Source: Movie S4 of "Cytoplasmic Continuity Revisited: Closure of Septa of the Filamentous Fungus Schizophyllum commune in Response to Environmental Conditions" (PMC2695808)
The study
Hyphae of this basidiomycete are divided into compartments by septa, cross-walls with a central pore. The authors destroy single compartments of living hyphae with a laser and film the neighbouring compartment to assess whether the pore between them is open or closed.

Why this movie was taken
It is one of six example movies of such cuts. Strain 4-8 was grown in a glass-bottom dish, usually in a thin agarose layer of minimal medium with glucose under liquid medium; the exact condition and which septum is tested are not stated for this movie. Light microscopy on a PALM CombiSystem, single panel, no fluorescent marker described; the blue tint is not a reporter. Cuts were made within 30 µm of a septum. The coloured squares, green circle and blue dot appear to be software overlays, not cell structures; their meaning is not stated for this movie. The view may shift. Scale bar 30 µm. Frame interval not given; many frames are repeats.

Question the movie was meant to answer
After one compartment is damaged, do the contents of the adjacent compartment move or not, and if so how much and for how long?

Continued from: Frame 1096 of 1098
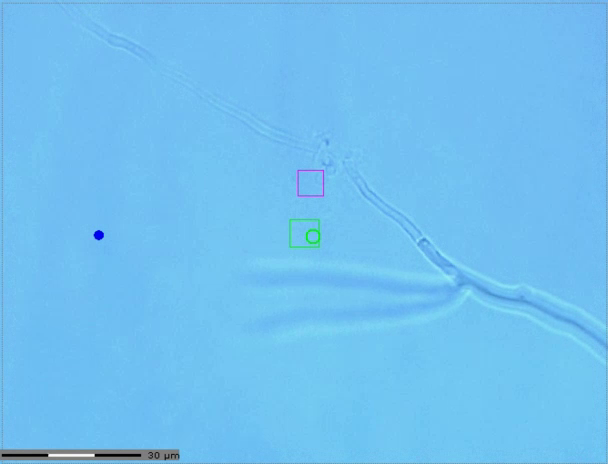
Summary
Septa divide the *S. commune* hypha into compartments connected by a central pore, which lets them share contents but exposes each to a neighbour's injury. When one compartment bursts, turgor should drive its neighbour's contents through an open pore. Real times are unknown because frames repeat. Through frame 304 the hypha was at rest, with no visible breach. By frame 307 the laser had severed it: the segment between cut and septum narrowed by about 15%, while the neighbour kept its width and its septum bowed toward the wound. A clear patch then appeared on the wound side of the septum and lengthened from about 1.4 µm to 4.9 µm by about frame 359, ever more slowly, while a gas-like bubble shrank from 12 µm and vanished. It then stopped, although the neighbour stayed full. From about 466 to 1096 the sample or view shifted and focus drifted, but the damaged segment, whenever readable, held no newly arrived vacuoles or dense cytoplasm. The pore was therefore probably open at the cut and closed soon after, with minor spilling.

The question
The contents of the adjacent compartment moved, but only a little and briefly. Clear fluid, probably cytosol or vacuolar sap, spread from the septum toward the wound at frames 307–359, about 5 µm in all and mostly in the first half. It filled less than 10 µm³, or roughly 2 µm of the neighbour's length, and a vacuole-like profile behind the septum moved 1–2 µm toward it. More fluid may have escaped unseen ahead of this column. The bubble dissolved over nearly the same frames, but no duration in seconds can be given. The front stopped while the neighbour kept its width and bowed septum, so closure explains the halt better than lost pressure. Companion movies from the same study agree: a similar clear patch grows beside a septum that its caption calls open but quickly closing (Movie S3), whereas over the first images after the cut none grows beside a closed one (Movie S2). What blocked the pore is not visible, and a gap left by recoiling cytoplasm may have contributed to the clear patch.

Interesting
First, the front slowed gradually rather than stopping at once. The pore may narrow step by step as material collects in it, or a vacuole drawn to the septum may help to block it. Confidence is moderate that the pore closed and low for the mechanism. High-speed imaging of a cytosolic fluorescent protein and a vacuole dye, with septal-cap mutants, would test this; in *S. commune* the cap is lost without the *spc33* gene (PMC13535464).

Second, the damaged segment narrowed on rupture while the neighbour, in the same focus, did not. An elastic wall losing turgor would do this, and the closed septum of Movie S2 shows the same contrast. Confidence is fairly high. Osmotic steps with a wall stain would measure wall elasticity and the turgor left in each compartment.

Third, the septum went from straight to bowed toward the dead side at the cut. Turgor probably bulges it, and the closed septum of Movie S2 bows in the same way. Its later darkening may reflect focus or plug material. Wall and membrane labels imaged in three dimensions before and after cutting would separate these; raising external osmolarity should flatten a pressure-driven bulge.

